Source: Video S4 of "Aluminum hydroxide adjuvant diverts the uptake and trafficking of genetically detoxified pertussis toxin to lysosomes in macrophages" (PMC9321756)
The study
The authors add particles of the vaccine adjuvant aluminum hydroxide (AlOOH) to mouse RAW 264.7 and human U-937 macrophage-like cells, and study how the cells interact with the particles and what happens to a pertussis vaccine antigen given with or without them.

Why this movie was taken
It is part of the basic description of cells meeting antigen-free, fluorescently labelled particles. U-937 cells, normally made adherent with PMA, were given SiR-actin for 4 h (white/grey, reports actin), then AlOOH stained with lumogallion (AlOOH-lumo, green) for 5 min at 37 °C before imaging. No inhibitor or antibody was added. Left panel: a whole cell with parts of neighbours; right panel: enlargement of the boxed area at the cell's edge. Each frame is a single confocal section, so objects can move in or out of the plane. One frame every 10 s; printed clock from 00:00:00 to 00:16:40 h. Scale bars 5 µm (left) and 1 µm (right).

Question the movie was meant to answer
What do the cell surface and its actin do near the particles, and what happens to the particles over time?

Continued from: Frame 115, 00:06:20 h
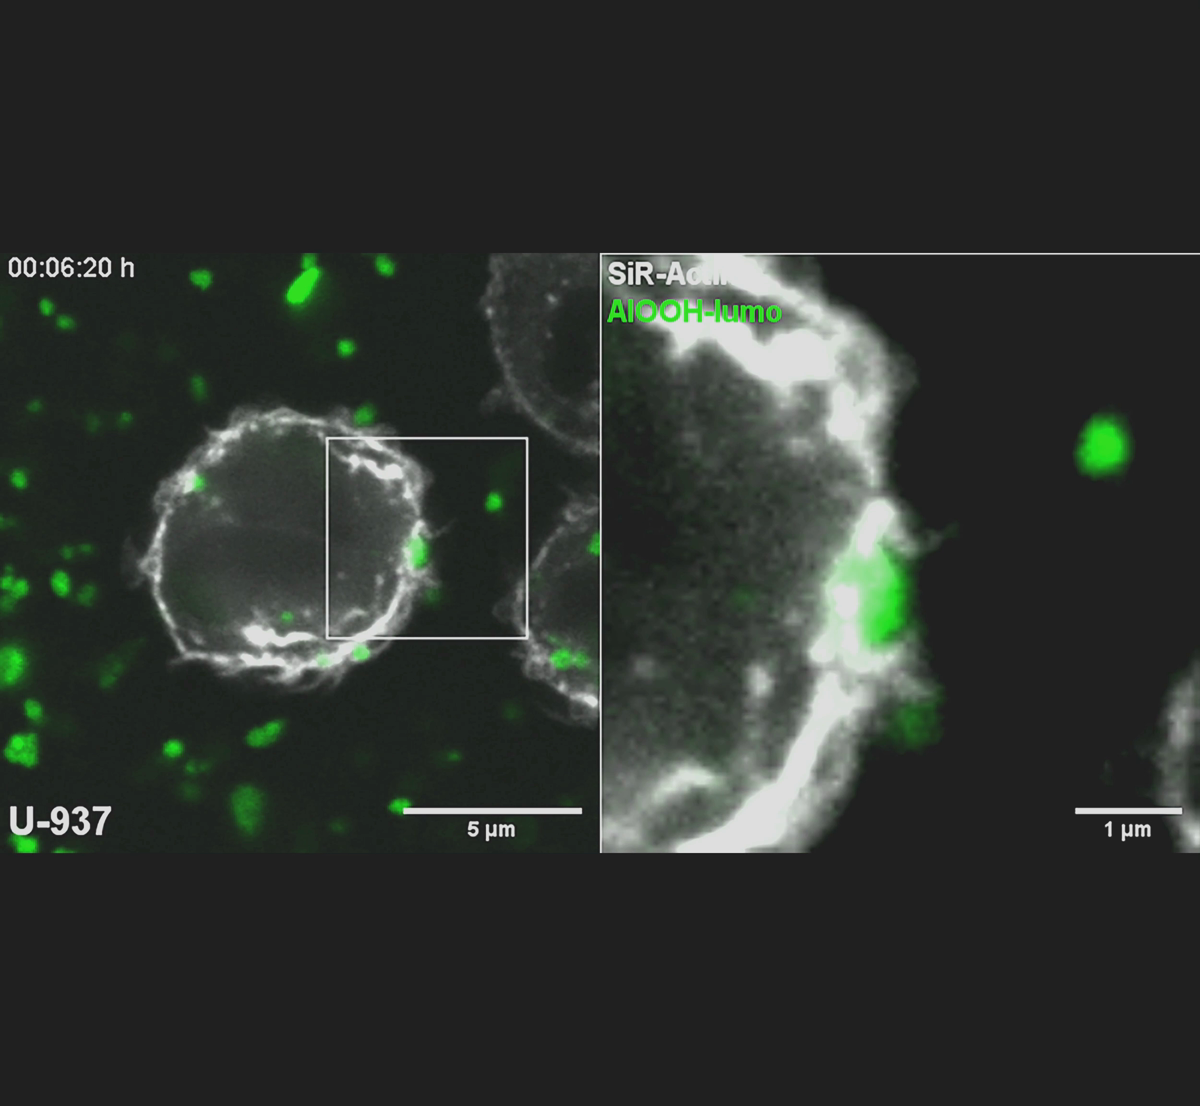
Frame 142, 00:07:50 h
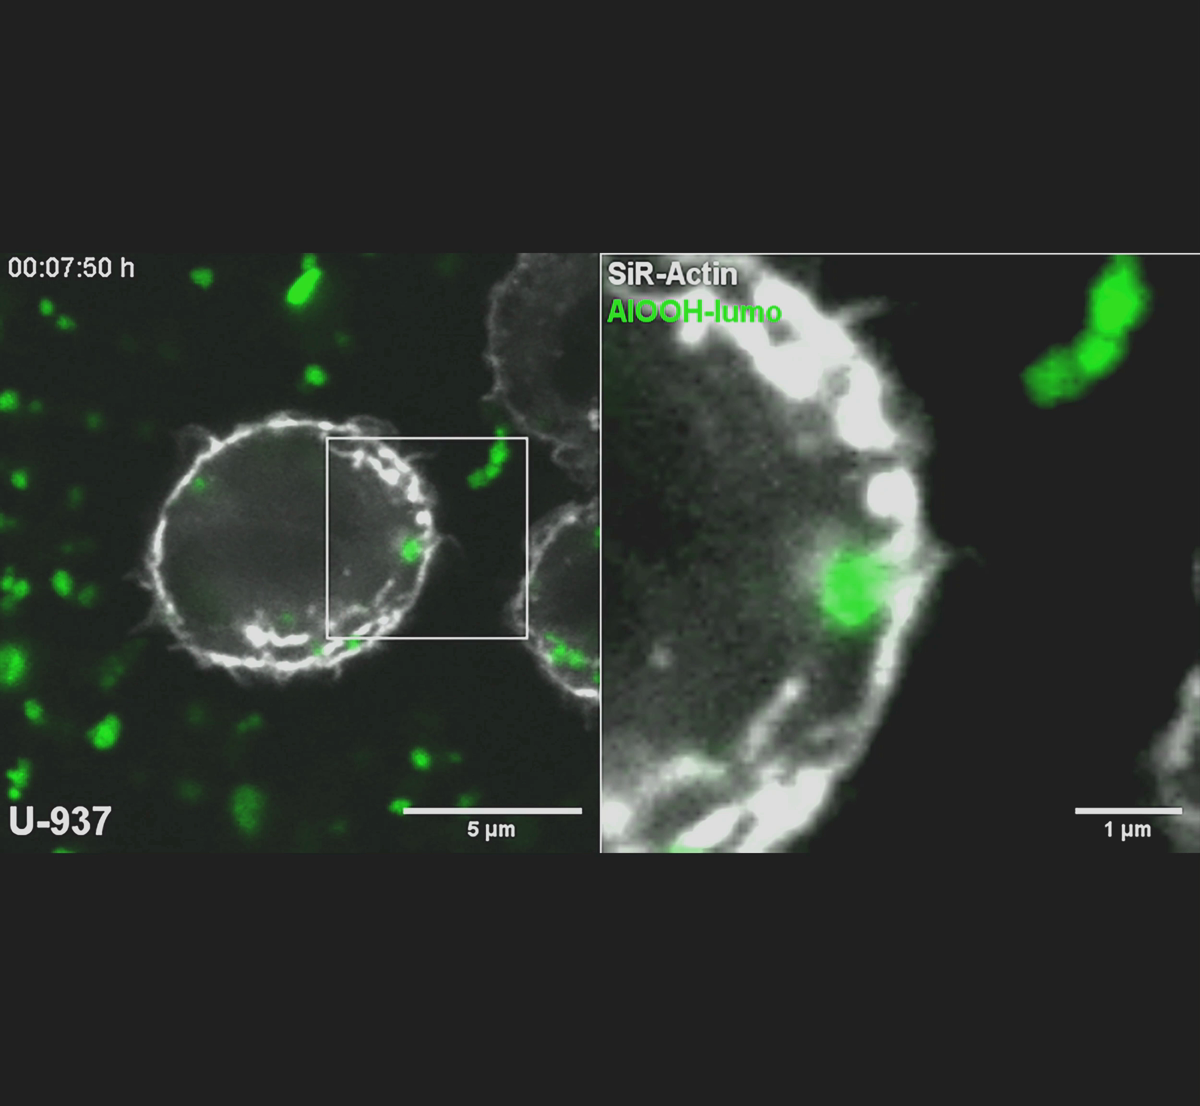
The cell has now enclosed the particle in this plane, turning the open cup into what is probably a phagosome. By 06:40 the actin-rich shoulder has grown into an arm reaching about 0.4 µm beyond the particle's bare face. At 06:50 a faint actin-edged arch joins this arm to the opposite lip of the cup, about 0.5 µm outside the particle and over an actin-poor gap, while the bright actin at the cup base fades. Over the next 30 to 40 s the arch draws closer and gains SiR-actin until it forms a continuous cortex outside the particle. Two arms bridged over a bare face fit the closing lips of a phagocytic cup. A bleb or a ruffle entering the section could also give a smooth, actin-poor arch, so the mechanism is not settled.

The particle's centre moves inward only about 0.3 µm, so new surface growing over it contributes much of the enclosure. The diffuse actin left around it fits the disassembly seen as other phagosomes form. A dense actin spot stays at one edge, and a spike rises near the closure site. Membrane sealing remains unproven without a membrane marker or other planes.

The smaller particle suspected of being captured beside the cup left the surface by 06:30, so it was not firmly held. The second particle, pulled in farther along the edge, did stay. By about 07:10 it too has a continuous actin layer outside it and lies between two actin sheets.

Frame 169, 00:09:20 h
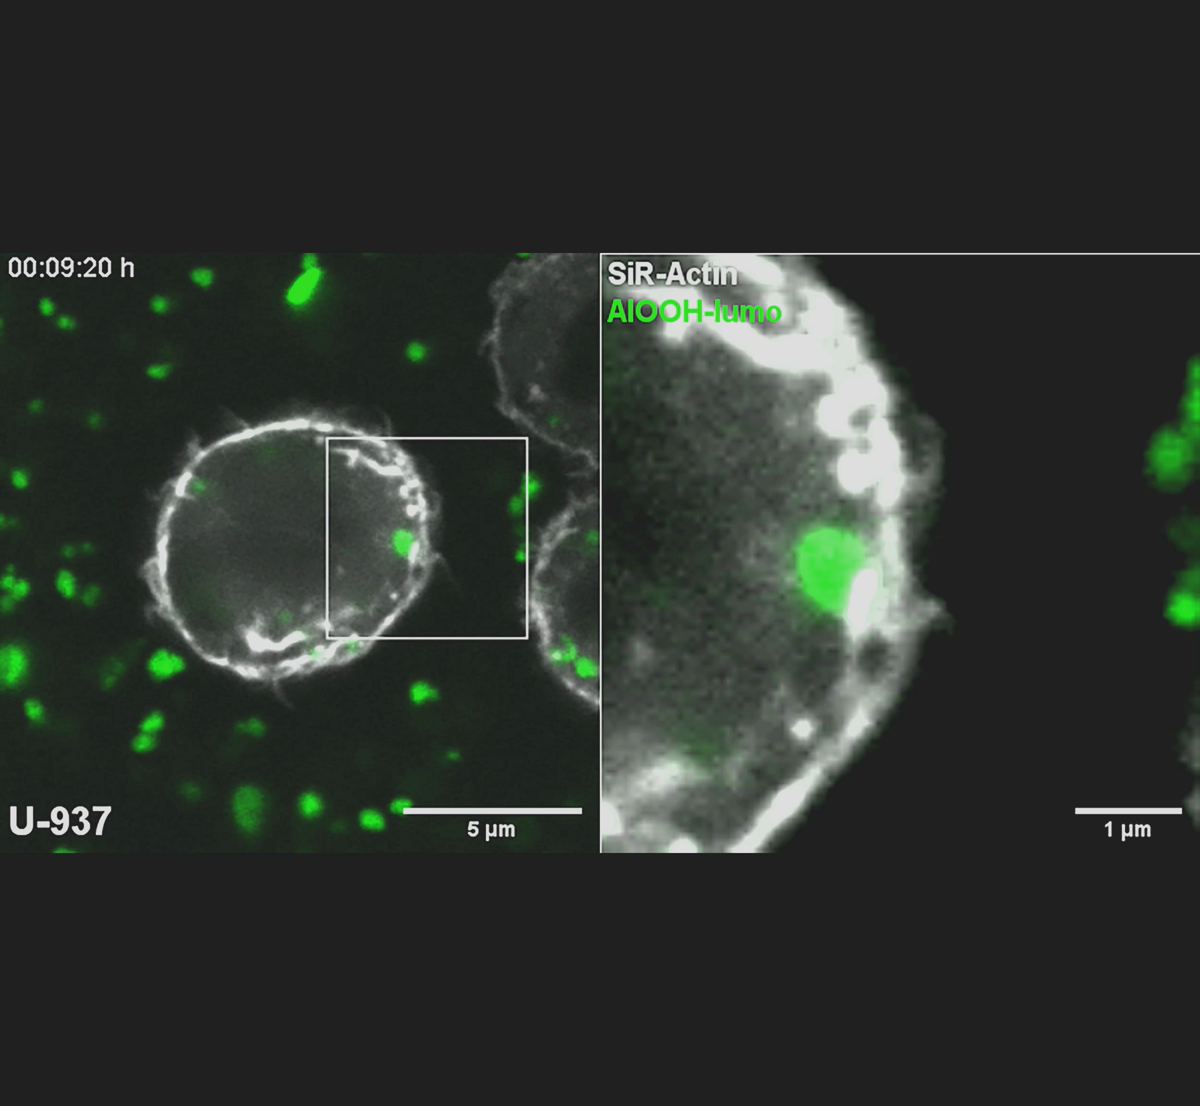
The cell keeps the particle just beneath its cortex, which supports internalisation, while the surface outside continues to remodel. Continuous SiR-actin now separates the particle from the medium throughout, and the actin haze on its inner side thins, as expected once a phagosome sheds its coat. The particle shifts only about 0.3 µm inward, roughly as the cortex does, and a dense actin patch remains against its outer flank. It may therefore still be held at the cortex, or joined to the surface outside this plane.

By 08:30 a faint bulge reaches roughly 0.8 µm outward beside the particle, over an intact cortex, with thin spikes at its margins. It fills with actin by 08:50, gains a rim and is largely drawn back by 09:20, leaving a small dark gap beneath the new edge. A second, farther along, follows the same course and is still partly raised. This order suits pressure-driven blebs that rebuild a cortex and retract, as in other cells (PMC4632591), though the spiked margins would also suit ruffles cut by the section. Both bulges rise over intact cortex and contain no particle, unlike the arch that spanned the particle's bare face. They therefore do not settle how that closure worked, and need not be a response to AlOOH.

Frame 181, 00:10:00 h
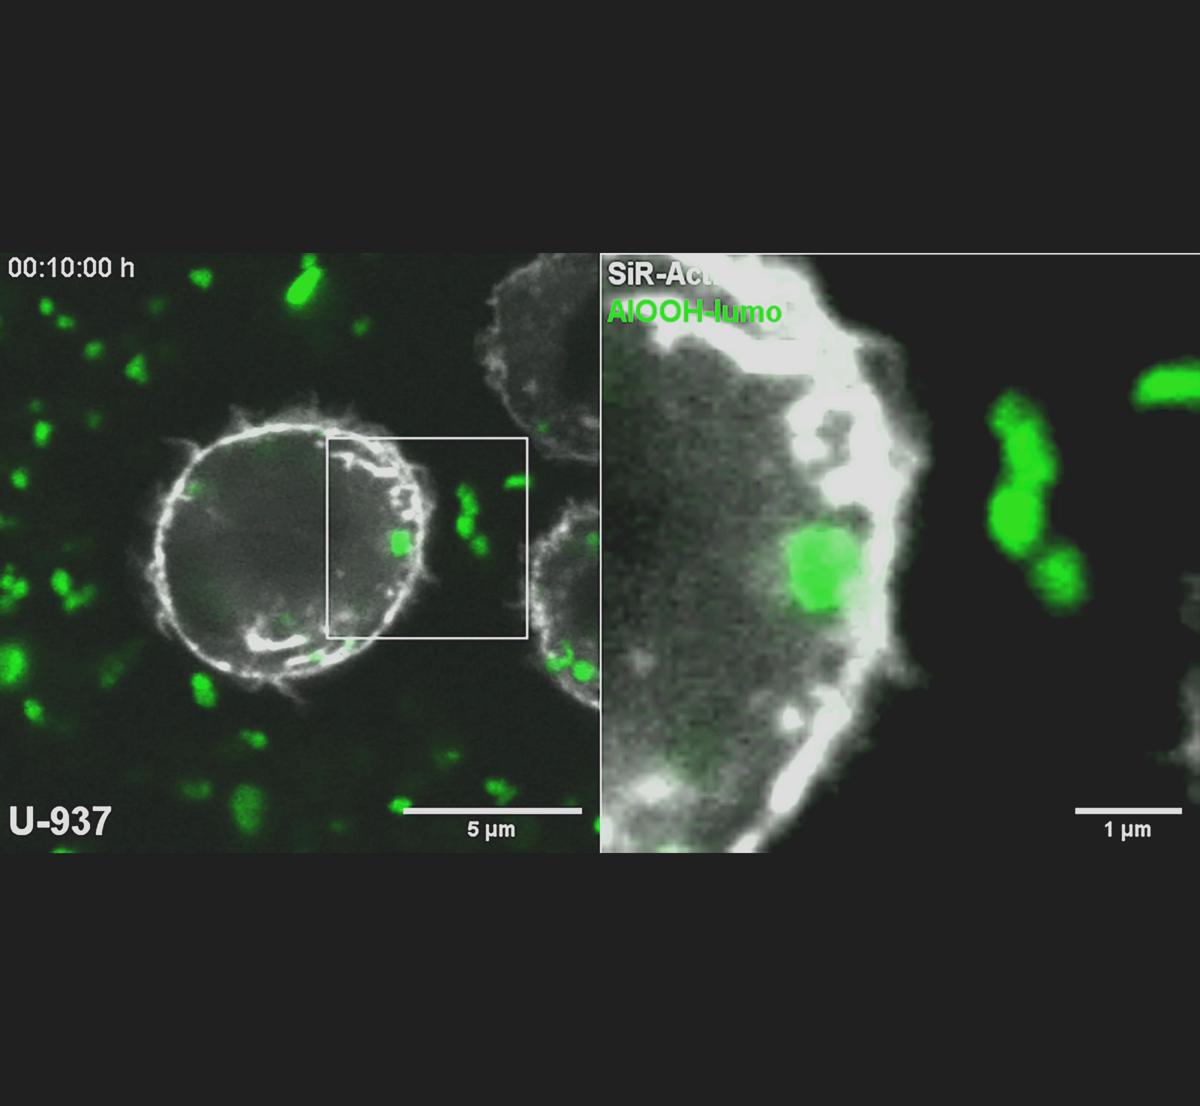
The cell appears to be dismantling the last dense actin on the enclosed particle, a step that would fit a maturing phagosome. The patch on the particle's outer flank shrinks gradually until 09:50, and by 10:00 only a diffuse SiR-actin haze remains, continuous with the cortex. The small dark gap beside it narrows and closes over the same period. Depolymerisation or merging with the cortex could explain this, although the sharp final loss could also be the patch leaving the section. The particle moves less than about 0.1 µm, so losing the patch has not yet freed it to travel inward.

Blebbing probably continues: as the farther bulge flattens, another faint one rises higher on the shoulder from 09:40 and gains an actin rim by 09:50. Beneath the cortex, an actin-lined, particle-free gap widens. A chain of particles drifts to about 0.6 µm from the surface, but no protrusion visibly reaches it, so proximity alone has not triggered capture here.

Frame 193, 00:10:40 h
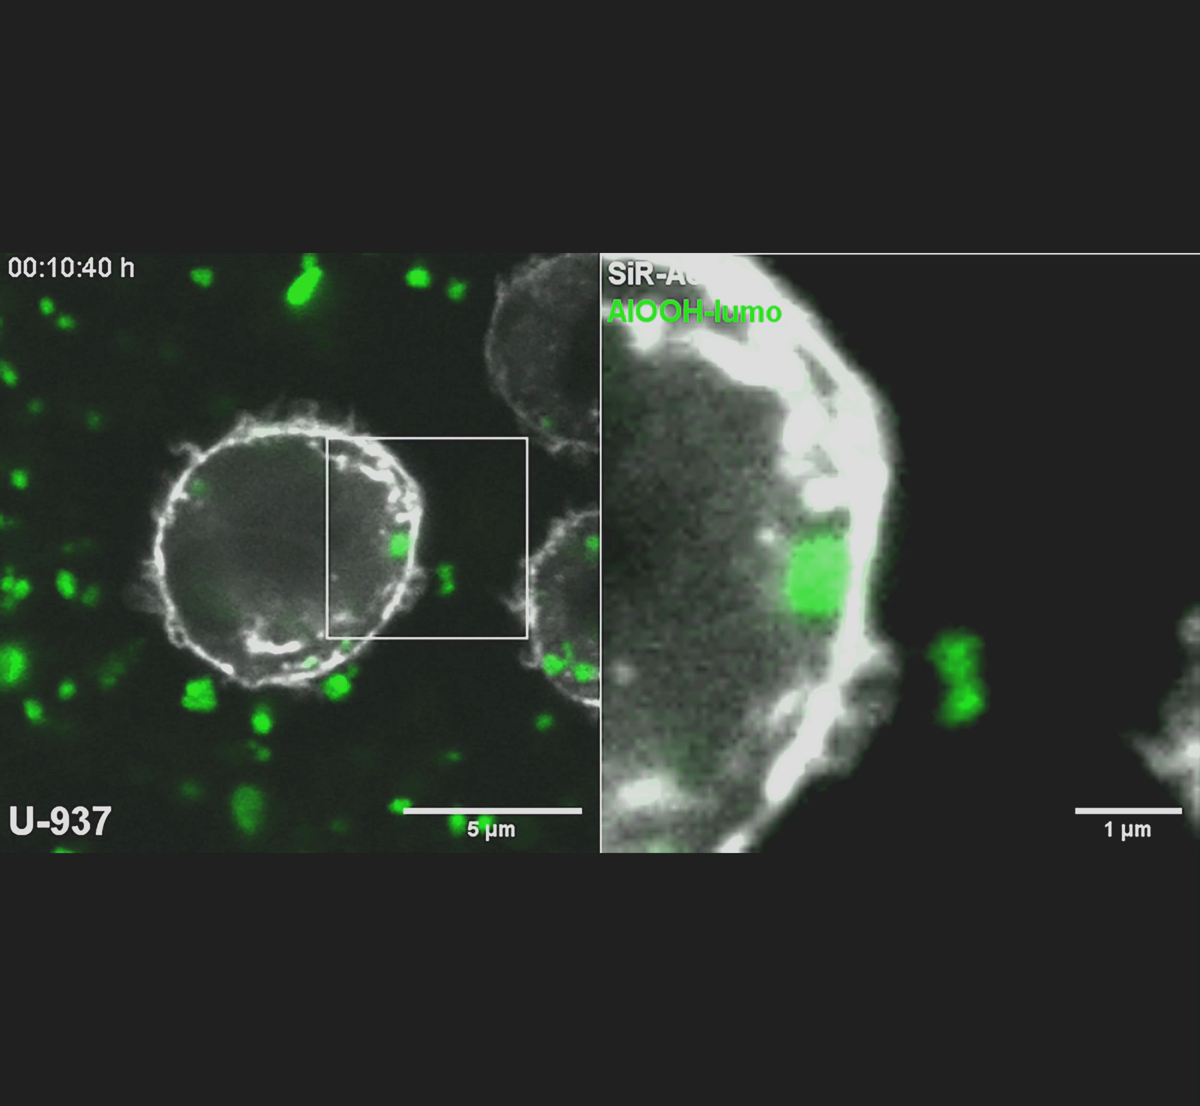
The cell keeps the particle just under a tightened cortex, while membrane activity shifts to new sites. The remaining SiR-actin haze on the particle's outer flank clears by 10:10 and stays away, leaving a thin, sharp cortex. That sustained loss favours local actin disassembly over a brief change of plane. The cortex draws inward about 0.2 µm but the particle barely moves, so they now lie flush. Lost actin alone has evidently not started inward transport. A small actin spot appears at the particle's inner edge from about 10:30, too briefly to interpret.

On the shoulder, the earlier bulge flattens, leaving a dark slit between two actin layers, as if a bleb retracted onto the older cortex. Below the particle, a small spike broadens by 10:40 into a fainter bulge about 0.5 µm outside an intact cortex, probably another bleb or a ruffle. A particle pair lies about 0.3 µm beyond it, without contact. The preceding chain rearranged and drifted within each 10 s, so this material is unbound and nearness may be chance.

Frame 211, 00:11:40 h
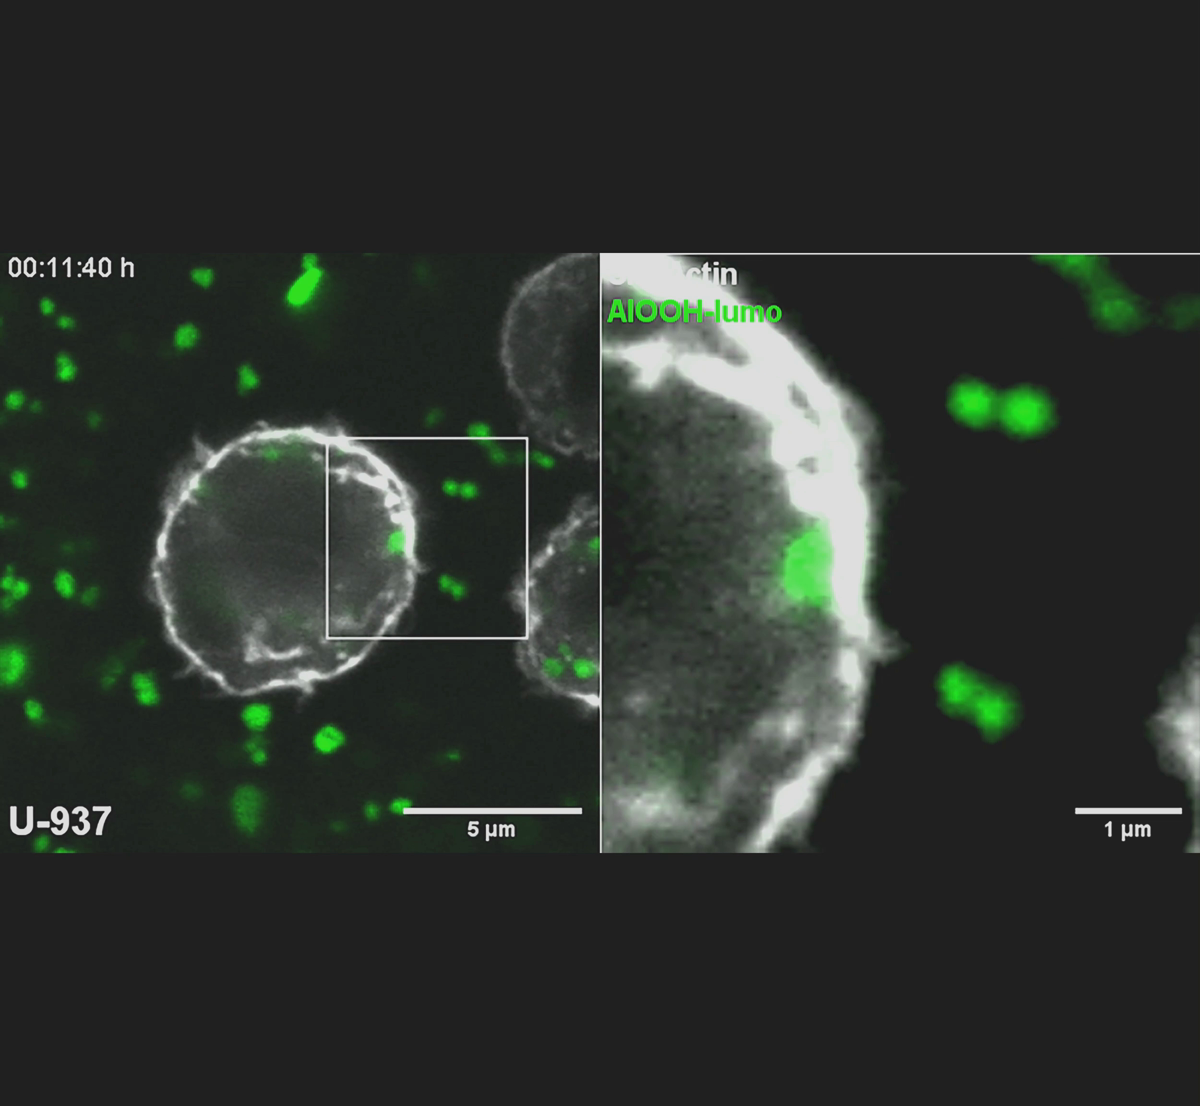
The cell appears to rebuild its edge below the particle by replacing the cortex, a different outcome from the earlier retracting bulges. The faint bulge spreads along the flank by 11:00 and gains a brighter SiR-actin rim over the next 20 s. Meanwhile the old cortex beneath breaks into diffuse strands. By 11:40 the rim is the main cortex there, about 0.3 µm outside the old line. This fits a bleb that assembles new actin while the former cortex depolymerises, though a ruffle shifting through the section could look similar.

Over the enclosed particle, the cell thickens its cortex from the inside. The dense SiR-actin layer grows from about 0.1 to 0.3 µm deep while its outer edge stays put, so actin now abuts or overlaps the particle's outer flank. The particle's visible profile narrows from that side, probably because saturated actin masks its lumogallion, although tilt or partial exit from the plane could add to this. It still shows no inward transport.

At 11:20 a loose cluster comes within roughly 0.2 µm of the surface, yet is gone by 11:30. A spike persists at the bulge's upper edge without touching nearby pairs, so capture probably needs adhesion as well as proximity.

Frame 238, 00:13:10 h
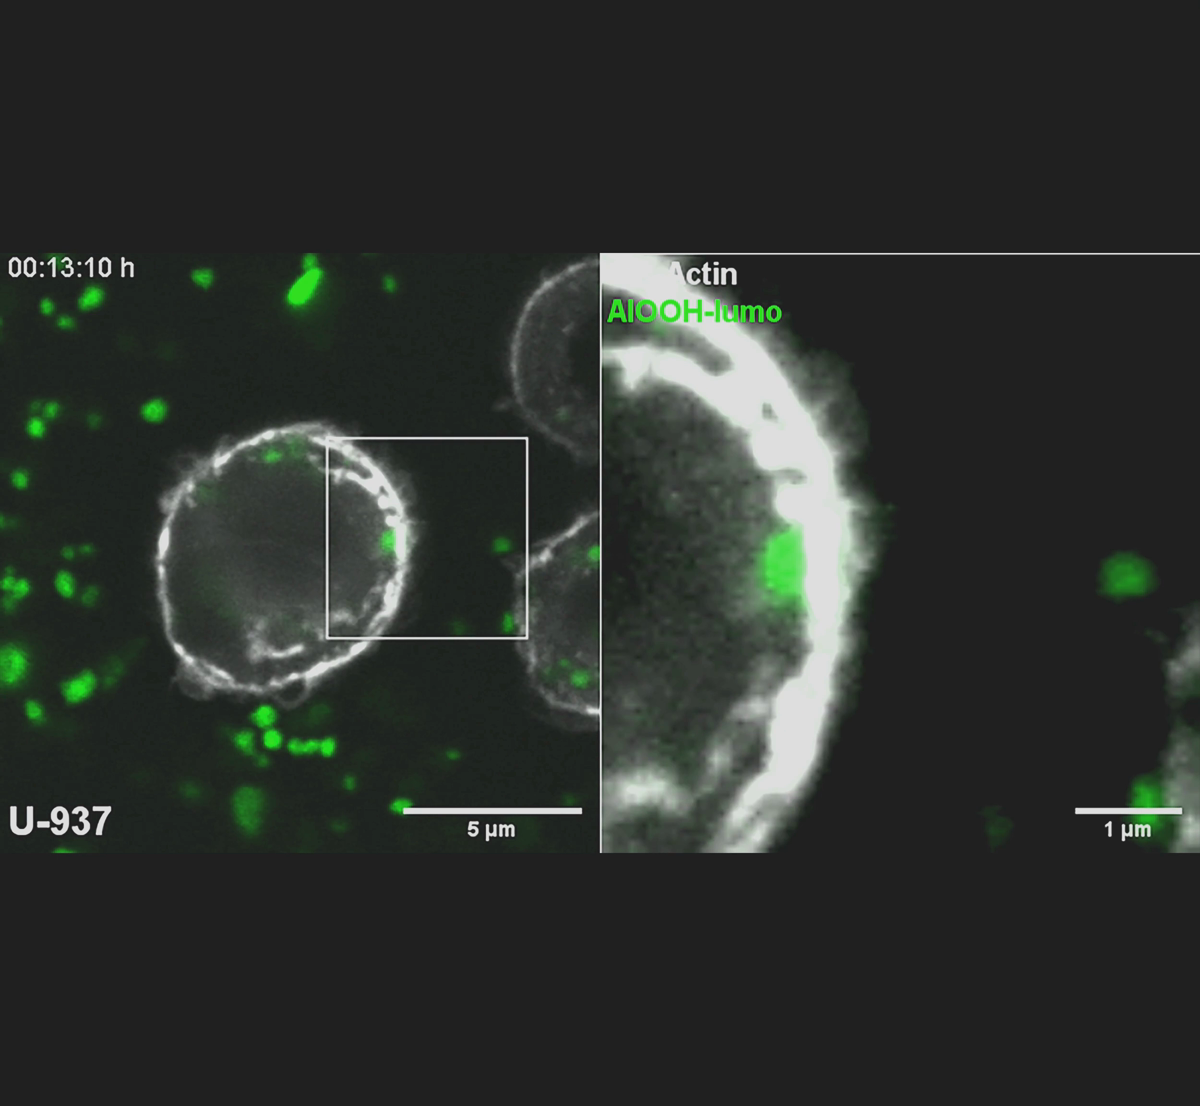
The cell appears to tighten and thicken its cortex, carrying the enclosed particle inward with it rather than transporting it separately. The cortex outside the particle and the particle itself both move inward by about 0.2 µm, staying closely apposed. The shift is similar to the one seen soon after enclosure, and again there is no sign of the particle leaving the cortex. On the lower flank the thin replacement cortex becomes a broad, dense SiR-actin band by 12:50, which suggests that actin continues to be added after the bleb-like expansion. The nearby spike folds into the surface by about 12:20.

From 12:20 a faint actin fringe spreads outside the dense cortex, and by 13:10 it forms a low bulge on the shoulder. Small, hollow actin-edged bulges also appear on the cell's opposite and lower sides. Their hollow form favours blebs, probably pushed out as myosin contraction raises pressure, although ruffles or slight tilting remain possible. Such widespread activity argues against a response confined to this particle. Free particles still pass without being captured here.

